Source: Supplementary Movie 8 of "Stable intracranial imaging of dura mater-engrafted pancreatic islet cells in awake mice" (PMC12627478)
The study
The authors transplant isolated pancreatic islets onto the dura mater (the outermost brain membrane) of mice, under a glass cranial window, and image the grafts by confocal microscopy. The mouse is awake, with its head fixed and its body free to move in an air-floating cage.

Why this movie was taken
Glucose injected under the skin is used in the study to challenge the grafts, so the authors needed to follow its delivery to the imaged site. 2-NBDG, a fluorescent glucose analog (green), was injected subcutaneously together with glucose (2 g/kg body weight) at 5 min. Grey is the backscatter (reflected light) signal, which outlines the islet and adjacent dura mater. There is one panel, labelled "SC 2-NBDG", after an opening title card. Recorded at 1 frame per second and displayed at 20 frames per second; the printed clock is mm:ss and ends at 24:57. Scale bar 100 µm. The genotype of the grafted islets is not stated for this movie.

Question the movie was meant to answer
Does the green signal change after the subcutaneous injection, and if so, when and where in the field?

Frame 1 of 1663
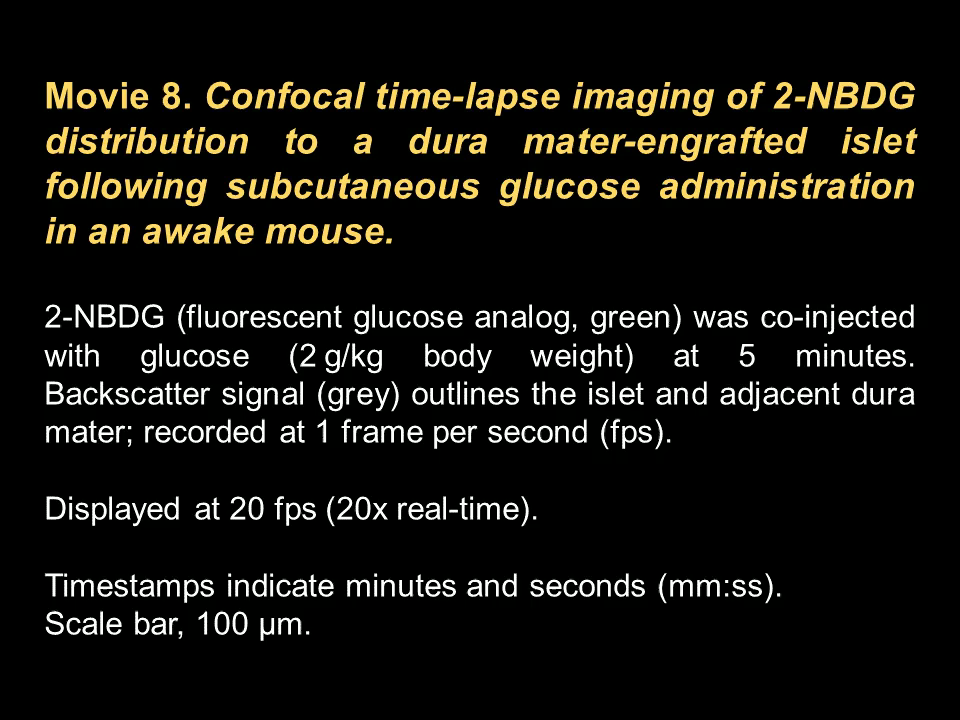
The system is a pancreatic islet living on the dura mater of an awake mouse. An islet is a compact cluster of endocrine cells, mostly insulin-secreting beta cells in the mouse. In the native pancreas, dense fenestrated capillaries bring glucose to these cells; beta cells take it up largely through GLUT2, and its metabolism closes KATP channels, depolarises the membrane, admits calcium and releases insulin. A graft must get its blood from the host, and dural vessels are suited to this because, unlike brain capillaries, they lack a tight blood-brain barrier.

Sugar injected under the skin has to cross the interstitium, enter local capillaries, circulate, and then leave vessels at the graft. The experiment probes that route with 2-NBDG, given together with glucose at 5 min. The tracer can report arrival in plasma, leakage into interstitium and uptake by cells, so rising signal alone would not separate these, nor would it measure glucose concentration or insulin release. Backscatter supplies the anatomy of islet and dura.

The opening frame is only the title card, so it shows no tissue, and the graft's perfusion and baseline signal cannot yet be judged. The minutes before injection should provide that baseline.

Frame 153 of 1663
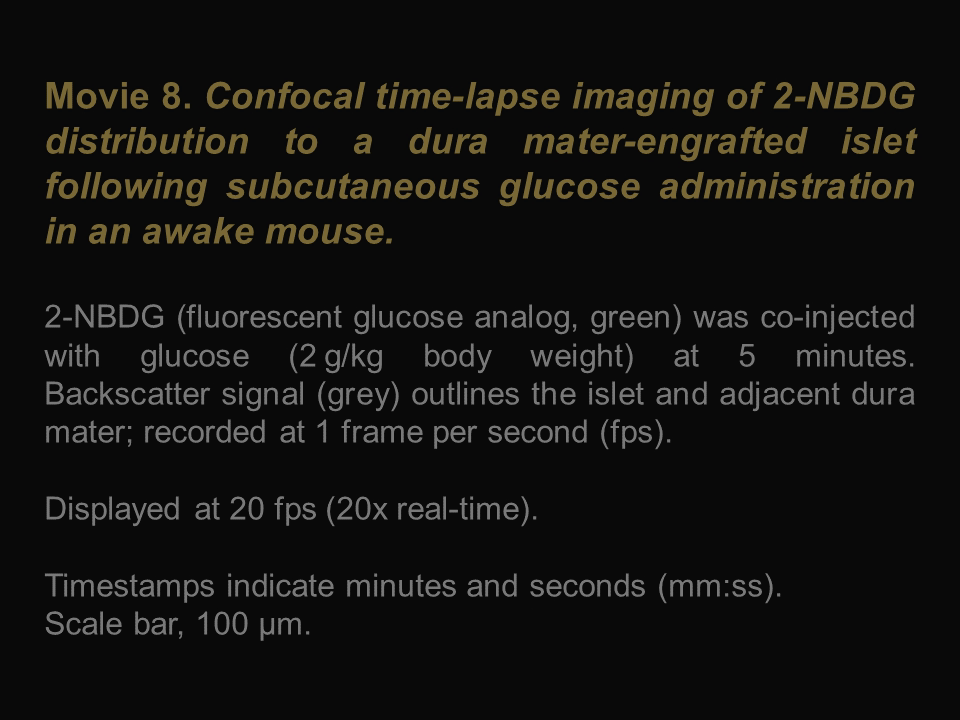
The islet and its dural bed still cannot be assessed, because this interval holds only the title card, now fading toward the recording. No tissue time has been shown, so the fade says nothing about 2-NBDG, perfusion or the mouse's physiology.

What matters next is the state of the graft before injection. No tracer has been given in those first five minutes, so any signal in the 2-NBDG channel then must come from something else, such as autofluorescence from flavins or dural collagen, leaked reflected light, or a reporter if the grafted cells carry one, since their genotype is not stated. Only a rise above that starting level, and after 5 min on the printed clock, could be attributed to the tracer. The backscatter should help here: if the tissue outline holds steady, a later change in fluorescence is less likely to come from the awake animal moving the islet through the focal plane.

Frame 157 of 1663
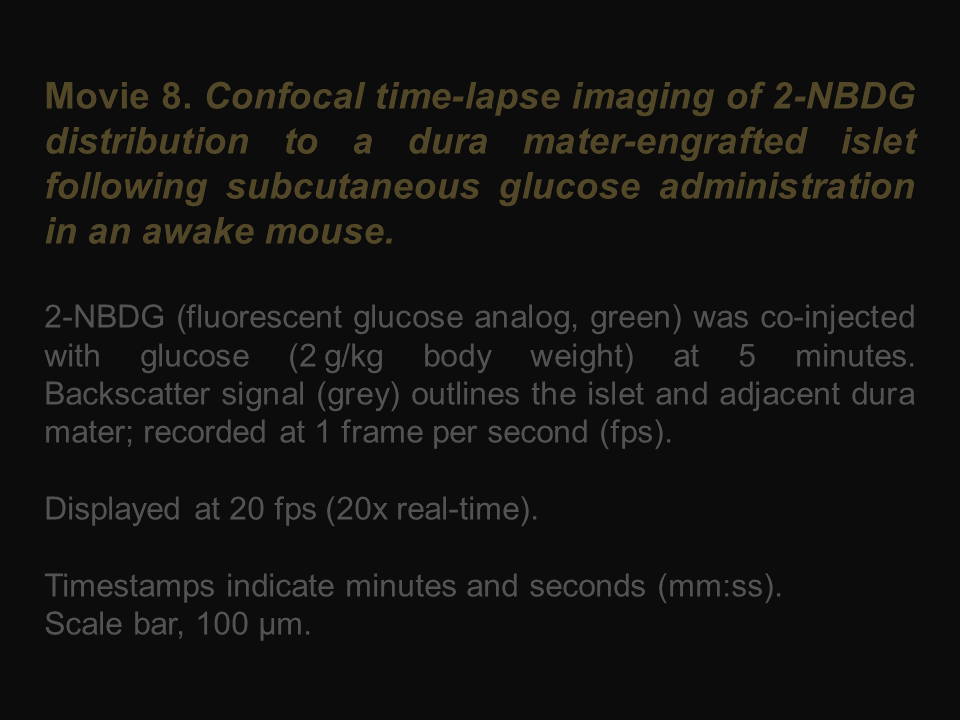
The islet and the dura around it are still out of view: the title card has only faded further, so no tissue time has passed that we can see, and the graft's baseline and perfusion remain unknown. The dimming belongs to the card and carries no information about 2-NBDG.

Once tissue appears, the place where the tracer first rises will be as informative as the time. If it comes by blood, dural vessels and any capillaries within the graft should brighten first, with interstitium and cells following. A rise that crept in from the islet's edge would instead suggest that diffusion from surrounding dura supplies much of the graft, as is known for freshly transplanted islets before host vessels grow in. A nearly simultaneous rise everywhere would fit fast exchange through leaky vessels, since 2-NBDG is a small molecule.

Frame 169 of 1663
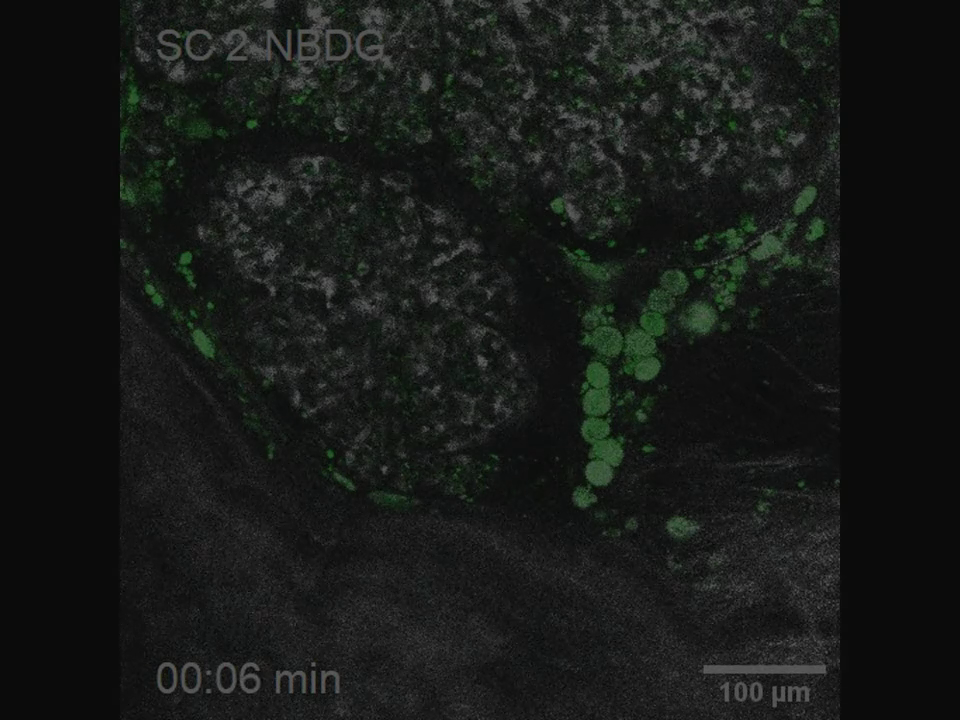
The graft is now visible and still untreated: the clock reads 00:06, nearly five minutes before injection. Granular, strongly scattering endocrine tissue forms an oval lobe roughly 0.3 mm long beside a larger mass, either two islets or lobes of one. Dense insulin granules probably contribute to this scatter. Darker bands separate the masses and could hold vessels or connective tissue, which backscatter alone cannot settle.

The 2-NBDG channel already carries signal, and it cannot come from this injection. The strongest comes from smooth, round bodies about 25 µm across, strung in a branching row beside the islet tissue; their size and grouping suggest lipid-filled adipocytes, perhaps along a vessel. Smaller spots along the graft margins and within it could be lipofuscin-laden macrophages or other autofluorescent material. A reporter or residual dye remains possible.

The brightening here is the movie's fade-in, so no physiological response has occurred. Later uptake must be judged against this uneven baseline, best in the dim islet interior and dark bands.

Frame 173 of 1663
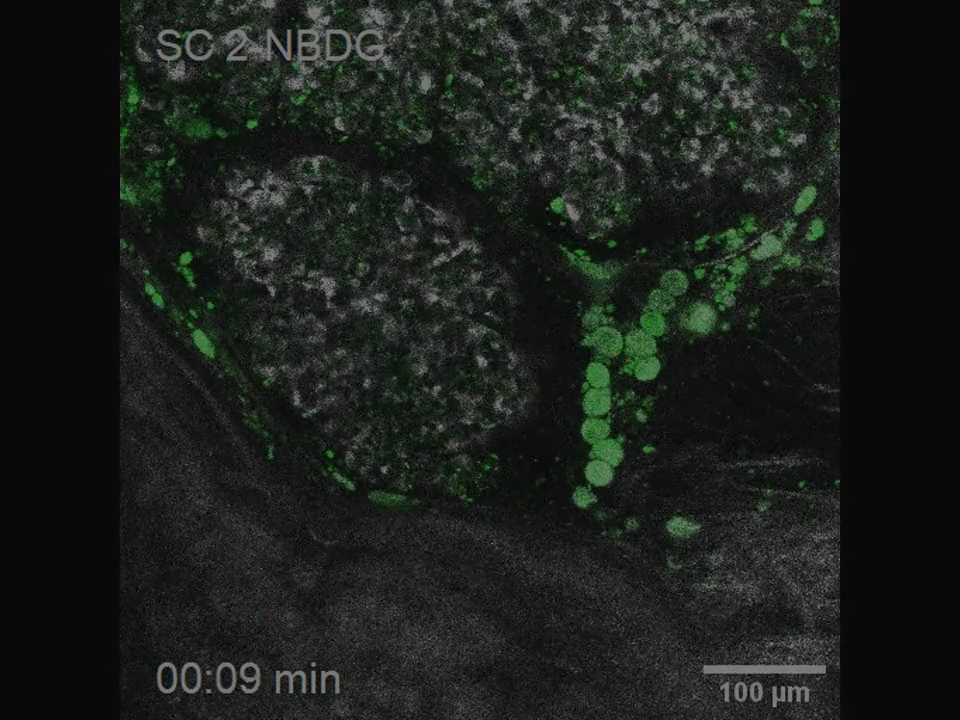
The graft is unchanged and still in its untreated state: the clock has advanced only three seconds, to 00:09, and the overall brightening is the rest of the movie's fade-in. The rows of round bodies, the spots along the islet margins and the granular endocrine tissue all keep their places and outlines. The awake mouse has therefore not visibly shifted the graft or moved it out of focus over these seconds, which is too short a span to prove stability for the whole recording.

The round bodies carry signal across their whole width rather than only at a rim. That fits adipocytes each filled by a single large lipid droplet, though backscatter and autofluorescence cannot confirm it. The dark bands around the oval lobe stay nearly free of signal, so they remain a sensitive place to detect 2-NBDG when it arrives, whether they hold plasma or interstitium.

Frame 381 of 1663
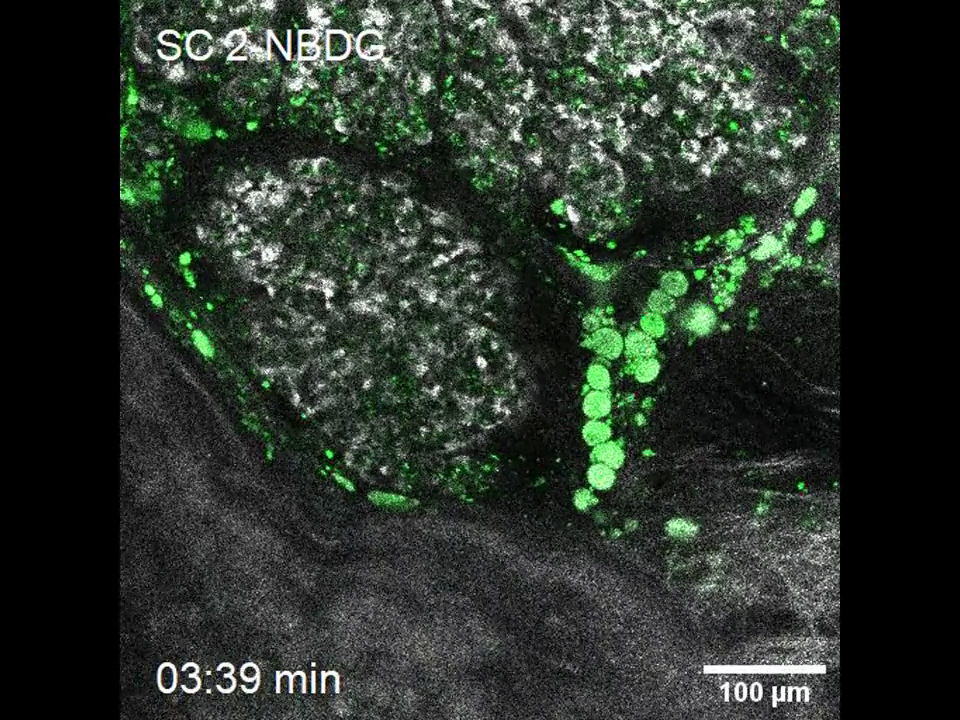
The graft stays at its pre-injection baseline: the clock reaches 03:39, still more than a minute before the sugar is given, and no part of the tissue shows a sustained rise in signal. The brightening since the last note is only the fade-in finishing, and from 00:45 onward the adipocyte-like bodies and the marginal spots hold nearly steady, with little if any bleaching. This signal therefore belongs to a stable, pre-existing source, and the dark bands and the dim endocrine interior have not begun to fill.

The tissue drifts only slightly, without jumps. By 03:39 the lower round bodies sit about 2 µm from where they began, the oval lobe has moved less than 1 µm, and some of its granular detail has changed. A small shift in depth, perhaps from posture, breathing or slow relaxation of the dura, probably explains this. Single spots could thus appear or fade without tracer, so 2-NBDG arrival should be judged by a lasting rise across whole compartments.

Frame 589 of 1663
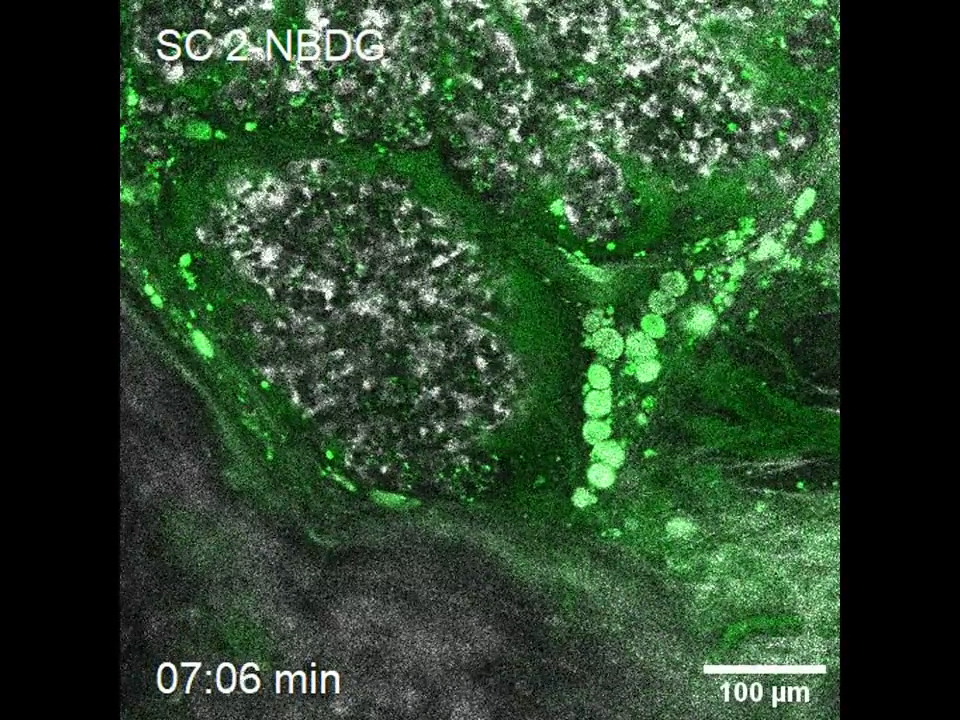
2-NBDG has reached the graft site, first outside the endocrine tissue. Between 04:39 and 05:15 the dura and graft jerk by up to about 5 µm, then return to place by 05:24. Handling of the awake mouse for the injection probably explains this, and the later sustained rise outlasts it. The tissue still looks like baseline at 05:21. A faint signal appears in the fibrous area beyond the adipocyte-like bodies and in the bands around the oval lobe from about 05:25 to 05:40, then climbs steadily to 07:06. Detectable delivery therefore takes roughly half a minute, fast enough to suggest transport by blood rather than diffusion from a distant injection site.

A curved tubular structure in the dura, dark in backscatter and probably a vessel, leads its immediate surroundings. From about 05:45 its signal is roughly one and a half times that of the tissue beside it, and it still is at 07:06. The simultaneous diffuse rise suggests that tracer is already leaking from dural vessels into loose interstitium, although plasma within the bands remains possible.

The oval lobe's interior gains only slightly. Packed cells leave little extracellular space, so delayed entry, slow uptake or scattering could explain this. The adipocyte-like bodies show no clear gain, but they may be too bright to reveal one.

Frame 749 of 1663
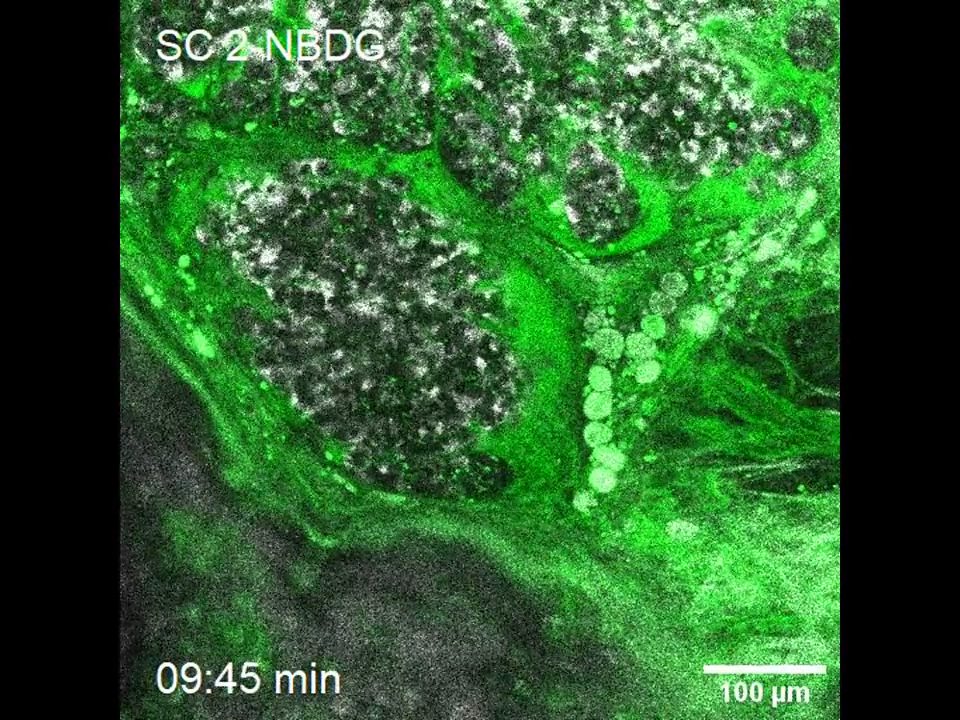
2-NBDG keeps accumulating around the graft, mostly in extracellular space. From 07:06 to 09:45 the signal climbs steadily, without a plateau, in the bands around the oval lobe, the clefts between lobules of the larger mass, and the fibrous dura. Absorption from the injection site is therefore probably still outpacing clearance.

The curved, probably vascular structure in the dura keeps brightening but loses contrast as the matrix around it catches up: its signal falls from about one and a half times that of its surroundings to less than one and a quarter times. That order fits tracer leaking from permeable dural vessels into interstitium, although a small focus change could contribute.

The endocrine cells remain mostly dark, with a sharp boundary against the filled bands, and their interior gains only a small fraction of what the bands gain. Tracer thus bathes the graft's surface, but there is no clear sign of strong cellular uptake. Beta cells could still be taking up the accompanying glucose, since 2-NBDG is an imperfect proxy for its transport. The adipocyte-like bodies do not brighten with their surroundings, consistent with pre-existing autofluorescence.

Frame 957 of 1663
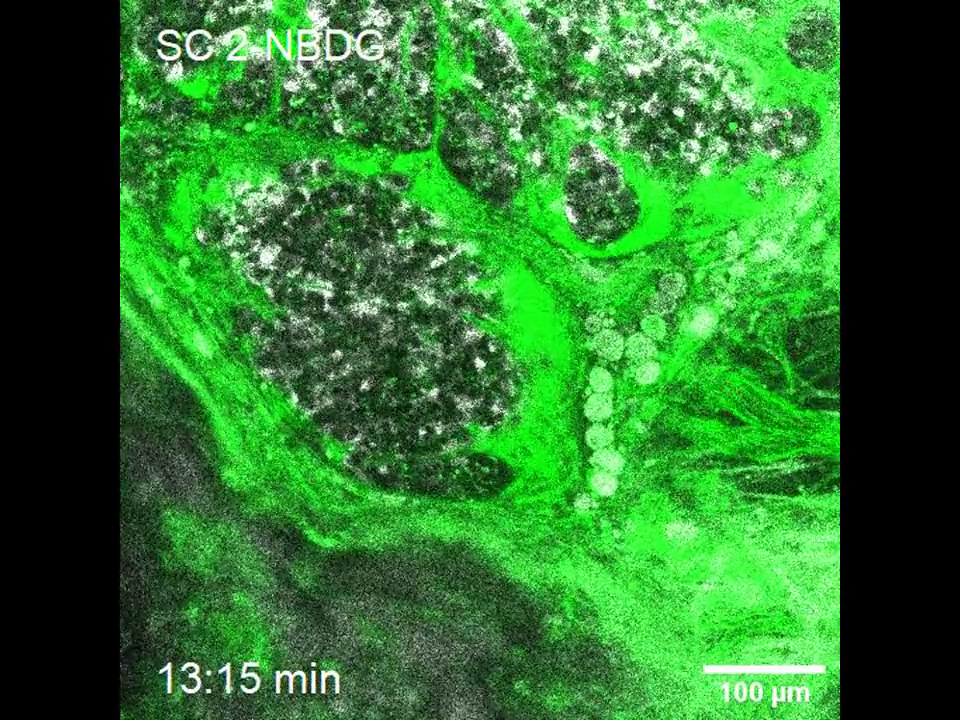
2-NBDG is still building up outside the cells eight minutes after injection, so delivery to the graft continues to exceed removal. The rise from 09:45 to 13:15 is gradual and shared by the bands around the oval lobe, the crescent around the small lobule and the loose fibrous tissue. This fits a slowly absorbed subcutaneous depot better than a brief bolus. The bands and the strongly scattering dura are now close to display saturation, which could hide a coming plateau there.

The dim tissue beyond the graft, across a wavy border, fills later: its signal roughly doubles in this interval, patchily. Sparser vessels, slower exchange or optical loss could each delay it. The bands look smoother than the loose fibre bundles, probably because they hold more fluid and less excluding fibre, although blood-filled space is not ruled out. Thin tracer-filled lines stand out between lobules of the larger mass. They may be septa or capillaries, and either would bring sugar closer to the inner endocrine cells.

The endocrine lobes keep sharp borders and look dark, but their interiors are slowly brightening too. Weak entry of tracer or light from labelled tissue above and below could explain this, so cellular accumulation is at most weak. The adipocyte-like bodies show no matching rise, further supporting a pre-existing signal.

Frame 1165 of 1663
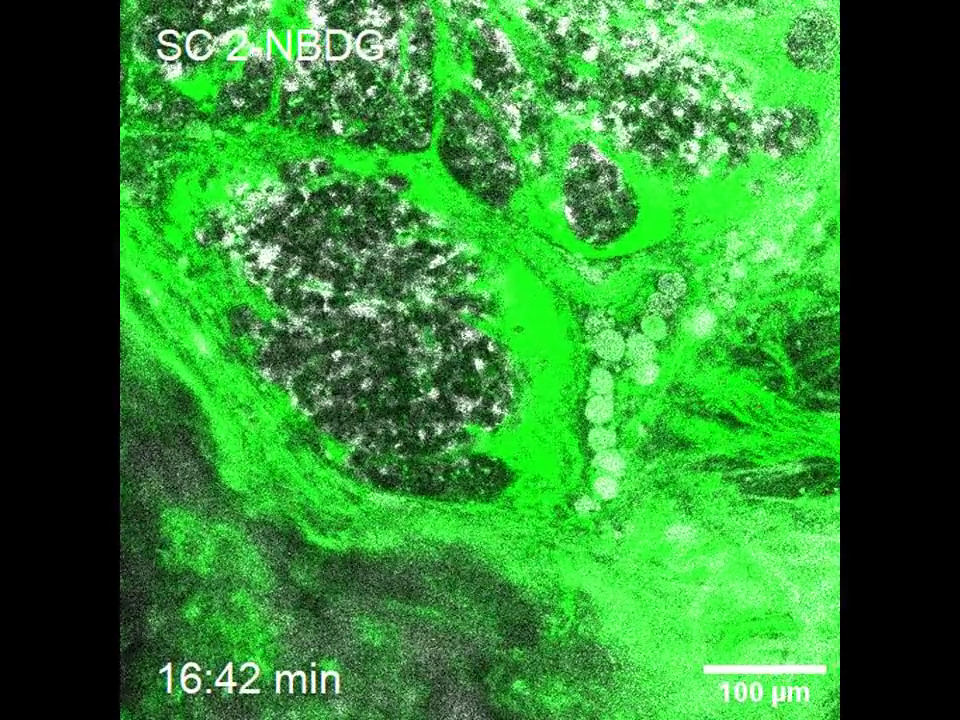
The graft's surroundings keep taking up 2-NBDG almost twelve minutes after injection, more slowly than before but not trivially. Between 13:15 and 16:42 the tissue that is not display-limited, including the loose fibres, the clefts between lobules and the dim tissue beyond the graft, gains about a quarter on average, so delivery there probably still exceeds clearance. The bands beside the oval lobe and the strongly scattering dura are largely saturated on the display and can no longer show whether their concentration is rising or level.

The tracer increasingly works as a negative stain. It outlines the small lobules beside the larger mass more completely, and indents the oval lobe's margin between small groups of cells. Tracer probably occupies the narrow spaces there, although a slight focus shift, evident from the altered granular pattern, may have exposed some of these edges. The deeper endocrine tissue stays far darker than the bands but brightens a little, so access to the graft's surface has still not become obvious cellular accumulation. Some adipocyte-like bodies now look dimmer than the tissue around them, as expected if their lipid excludes this water-soluble sugar.

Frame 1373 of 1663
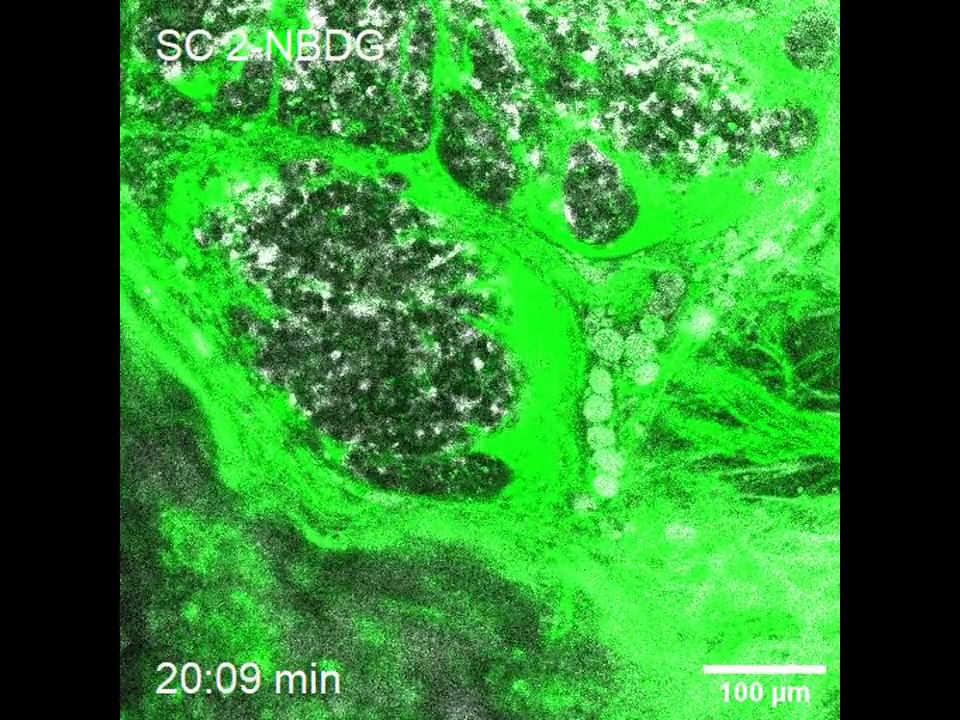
2-NBDG is still entering the tissue around the graft, though more slowly. Between 16:42 and 20:09 the unsaturated tissue gains roughly another tenth, a little over half the preceding rate. The dim tissue beyond the graft gains more, about 15 to 20 percent, with no sign of washout. Supply from the subcutaneous depot therefore probably still exceeds removal in these later-filling areas. The bands beside the oval lobe and the strongly scattering dura look level, but they are saturated and cannot show a balance.

The endocrine lobes remain much darker than their surroundings fifteen minutes after injection, making slow delivery to their surface a less likely explanation. Their interiors continue a slight rise. In islets grafted in the eye, injected 2-NBDG moved rapidly from intra-islet capillaries into islet cells (PMC7695455), so the weak signal here is notable; limited penetration, weak uptake or optical loss within the cells remain possible. Fine bright specks persist in the small lobule at the oval lobe's lower end without clearly multiplying. They could be autofluorescent lysosomes or tracer in small spaces, and are not evidence of progressive uptake.

